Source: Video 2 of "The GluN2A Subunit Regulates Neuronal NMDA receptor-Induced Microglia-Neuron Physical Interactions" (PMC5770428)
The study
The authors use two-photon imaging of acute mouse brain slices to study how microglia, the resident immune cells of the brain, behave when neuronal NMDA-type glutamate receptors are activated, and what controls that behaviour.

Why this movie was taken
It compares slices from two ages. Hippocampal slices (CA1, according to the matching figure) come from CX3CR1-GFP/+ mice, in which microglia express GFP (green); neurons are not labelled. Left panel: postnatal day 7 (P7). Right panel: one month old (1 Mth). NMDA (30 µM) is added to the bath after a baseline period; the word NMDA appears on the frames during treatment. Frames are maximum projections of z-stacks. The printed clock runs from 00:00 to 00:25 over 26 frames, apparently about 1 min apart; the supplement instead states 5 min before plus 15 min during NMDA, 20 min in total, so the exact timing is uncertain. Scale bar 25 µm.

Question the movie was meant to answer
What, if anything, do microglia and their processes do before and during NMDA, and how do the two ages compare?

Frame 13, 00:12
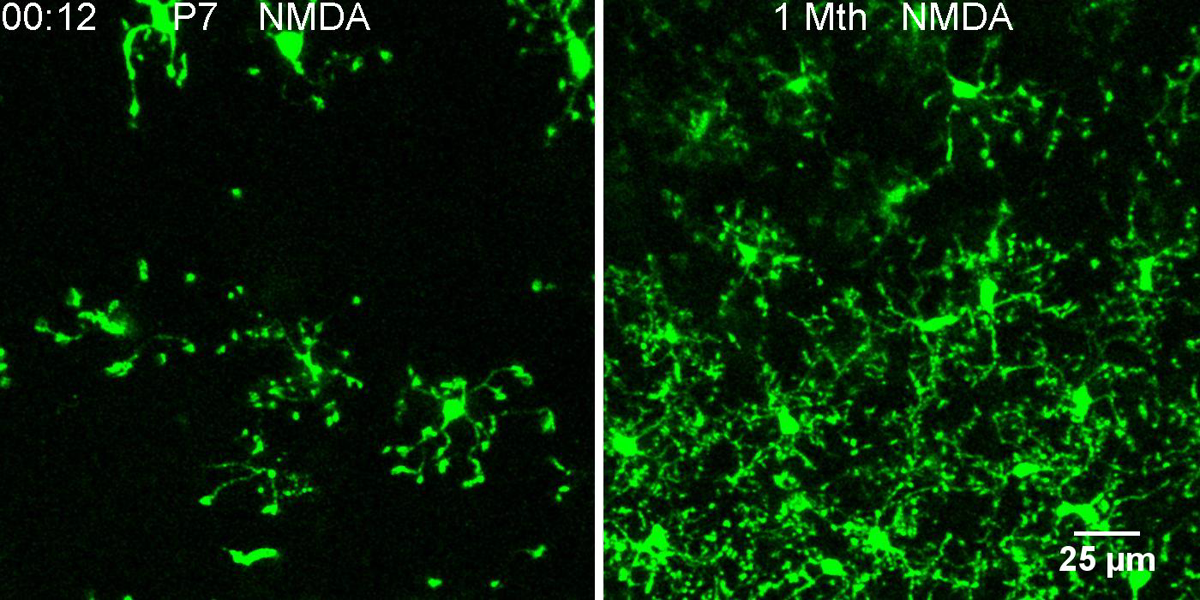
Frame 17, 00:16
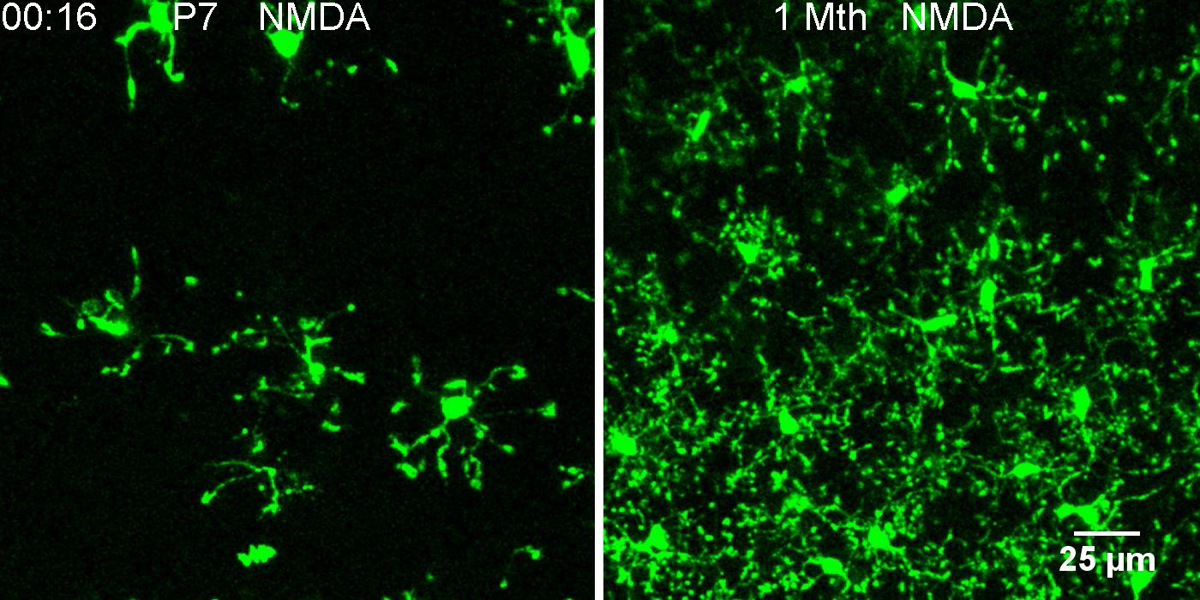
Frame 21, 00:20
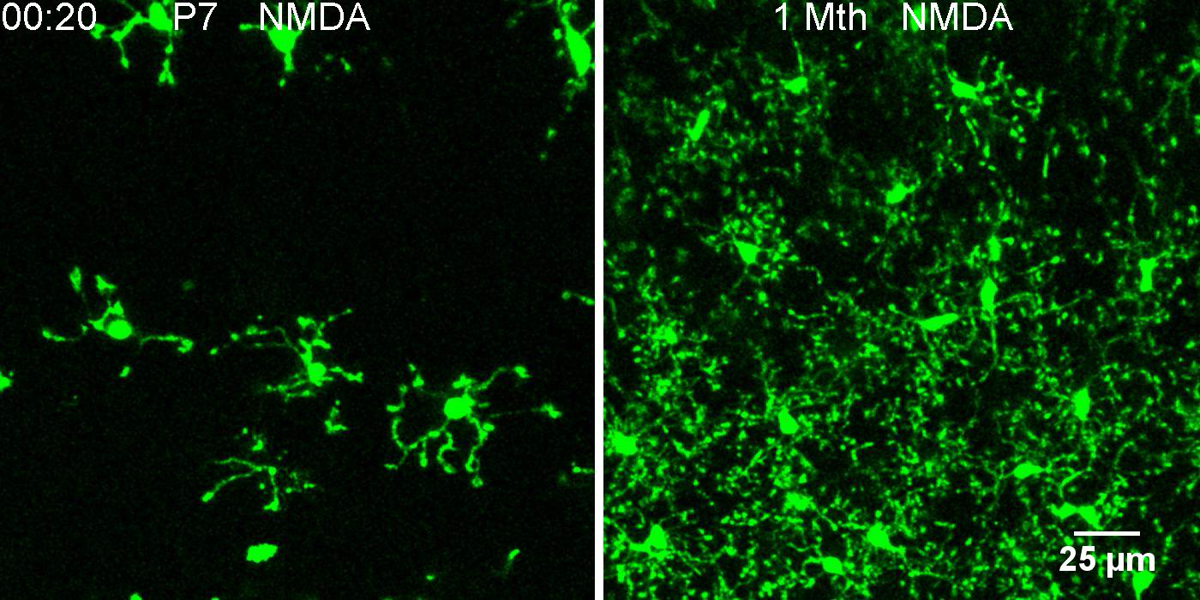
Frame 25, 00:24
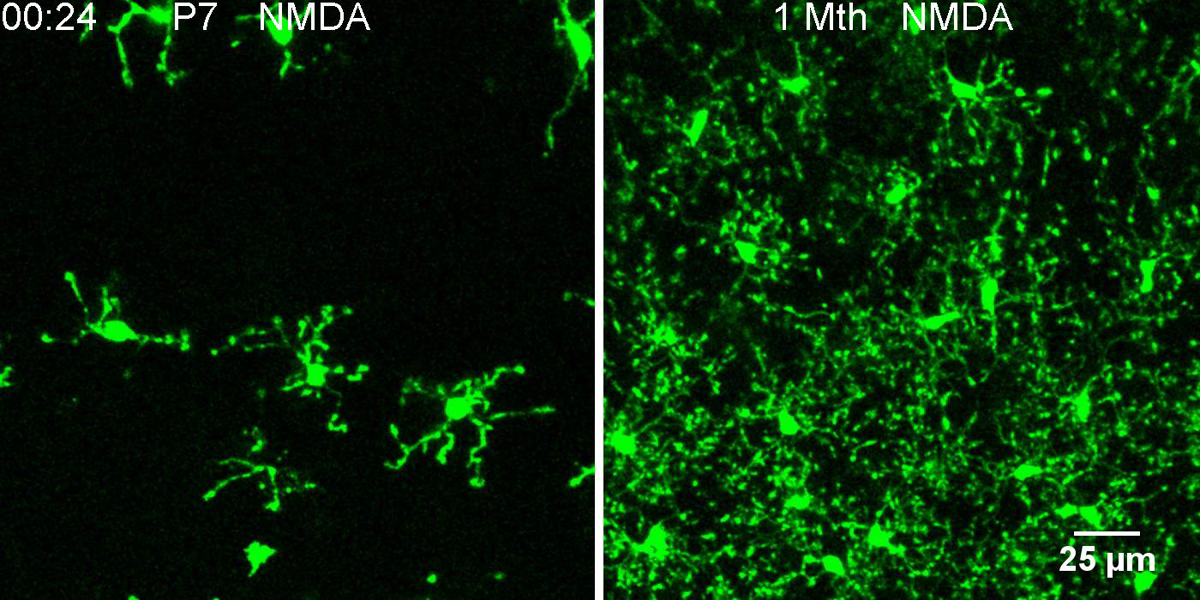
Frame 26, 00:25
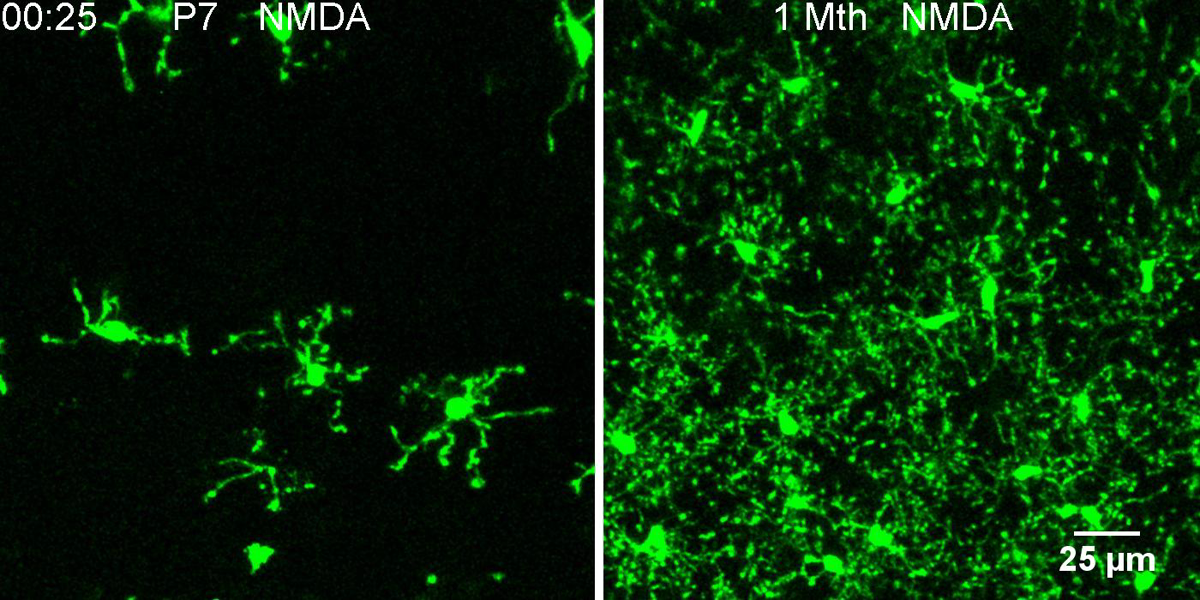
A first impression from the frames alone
One older microglia builds a one-sided rosette of bulb-tipped processes with a roughly constant outline while individual tips change. Frames show short bulbs multiplying around this soma from about 00:09, forming a dome mostly on its upper side by 00:14-00:16. The dome persists to the end although individual bulbs change every minute, and a thinner process points the other way. Uniform outgrowth toward a bath-wide signal would not by itself give one cell a stable, lopsided dome while neighbours mostly gain scattered tips. Inference: the tips may be covering a local unlabelled target, such as a neuronal soma or dendrite cluster releasing signal. Alternatively, this cell may have a branching mode with many filopodia-like tips. The notes record the halo but not its asymmetry or its persistence despite tip turnover.

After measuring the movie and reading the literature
Lopsided tuft of bulbs on one brain microglia
During NMDA treatment of one slice from a one-month-old mouse, 1 of 17 measured microglia ended with a dense one-sided tuft of bulb-tipped processes; neighbours also gained tips, some brightening on that side began before the drug, and tissue moving in depth may have contributed, so the cause is unknown.

What cannot be tested comes first. The file holds projections of unlabelled-neuron tissue from one slice, and the listed movies include no vehicle control, so neither the cause of the tuft nor its three-dimensional shape can be decided here.

The tuft itself is real. One microglia at the border of the dense process layer and the pyramidal layer gains many bulb-tipped processes, mainly above and right of its soma. Tips rise from about 25 to about 40 and the directional index from 0.12 to about 0.3. With a stricter detector it is the most lopsided of 17 cells late in its panel and the only one to pass a cut for many tips and strong one-sidedness.

Several results narrow the story. The outline grows until frame 20 rather than staying constant from frame 10. After frame 16 it overlaps itself better than the tips do (0.78 against 0.48 after six frames), but smoothing alone favours an outline and I ran no null. Neighbours respond as well: 4 of 13 other cells gain tips 1.8- to 4-fold. The dome also creeps brighter and larger before the NMDA label. Whether the side was set in advance is mixed: brightness was uneven by frame 6, yet baseline tip direction was ordinary for the panel.

Depth is a serious concern. Blurred somata sharpen during NMDA, and the target soma's segmented area rises from 28 to 55 square microns during dome growth. Against a pure depth effect, that area fell during the first frames while the dome brightened, the edge moved outward and the opposite side stayed flat.

In four other drug movies, lopsided cells with many tips number 12 of 103 before treatment and 11 of 103 late; none shows a change as large as this cell's, and two of the three that rise in both measures are in panels reported as non-responding.

The source paper shows extension into the cell layer at P30, bulbous contacts and converging tips in Figs 2 to 4; Figs 1, 5 and 6 were not opened. PMC5237828 describes convergence onto dendrites. Neither, in the passages read, describes one cell's one-sided tuft.

My preferred account is ordinary NMDA-evoked extension, uneven on this cell, with some depth movement. I had thought border position explained the direction, but only 1 of 4 border cells fits. A local neuronal target remains possible and untested. This is a single-cell curiosity; the original z-stack with labelled neurons would settle it.

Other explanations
1. Mainly z-shift/projection (about 25%). For: target soma area 28 to 55 um2 during dome growth; dome steps correlate with two cells coming into focus (r=0.76, 0.62); pre-drug creep of the dome; the passages of Methods read mention x-y registration only. Against: soma area FELL (36 to 28) in frames 1-7 while the dome brightened (53 to 65); dome edge moves out 15 to 19 um; opposite side flat. The correlations are weak evidence: of 6 cells, a sharp one also gives 0.63, others 0.41, 0.10 and -0.43.
2. Tips held around a local unlabelled target (about 10%). For: dark round voids beside the soma (frames 19-26) and bulbous tips on a labelled neuron in Fig. 2b inset. Against: neurons unlabelled, a void in a projection is not a body, a ring is already visible at frame 1, no convergence from several cells on a focus was seen. Untested.
3. Cell-intrinsic bushy form unrelated to NMDA (about 5%). For: 12 of 103 cells elsewhere pass the cut at baseline; dome creep before the label. Against: steepest tip rise is after NMDA, frames 9-17.

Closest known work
Nearest opened besides the source: PMC5237828 (selected passages), microglial process convergence after glutamate/NMDA in which tips gather on neuronal dendrites, with about 50% of microglia taking part after glutamate. Same kind of slice and stimulus; there processes converge on a focus, here tips ring their own soma. 
PMC5770428 (source, opened): same extension, bulbous tips and tip clusters, quantified by layer area rather than by cell. 
PMC5783715 and PMC12782555: abstracts only, not opened; general context.
Left as new: only a description of one cell's one-sided tuft.

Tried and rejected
Lateral drift, repeated frames and bleaching as causes: rejected. A lone responder: rejected (4 of 13 others rise at least 1.8-fold). Constant outline from frame 10: rejected. NMDA as sole trigger of the one-sidedness: not supported, pre-label creep. Border position as sufficient: not supported, 1 of 4 border cells. Lopsided cells elsewhere as replicates: rejected, 12 of 103 before and 11 of 103 late, and the index counts tips of overlapping neighbours. Correlation with somata coming into focus as proof of z entry: rejected, slow trends share timing. Correction to my first draft: it said 13 late cells outside this movie; the count is 11. It also said the side was already set before NMDA; intensity partly supports this, tip counts do not.

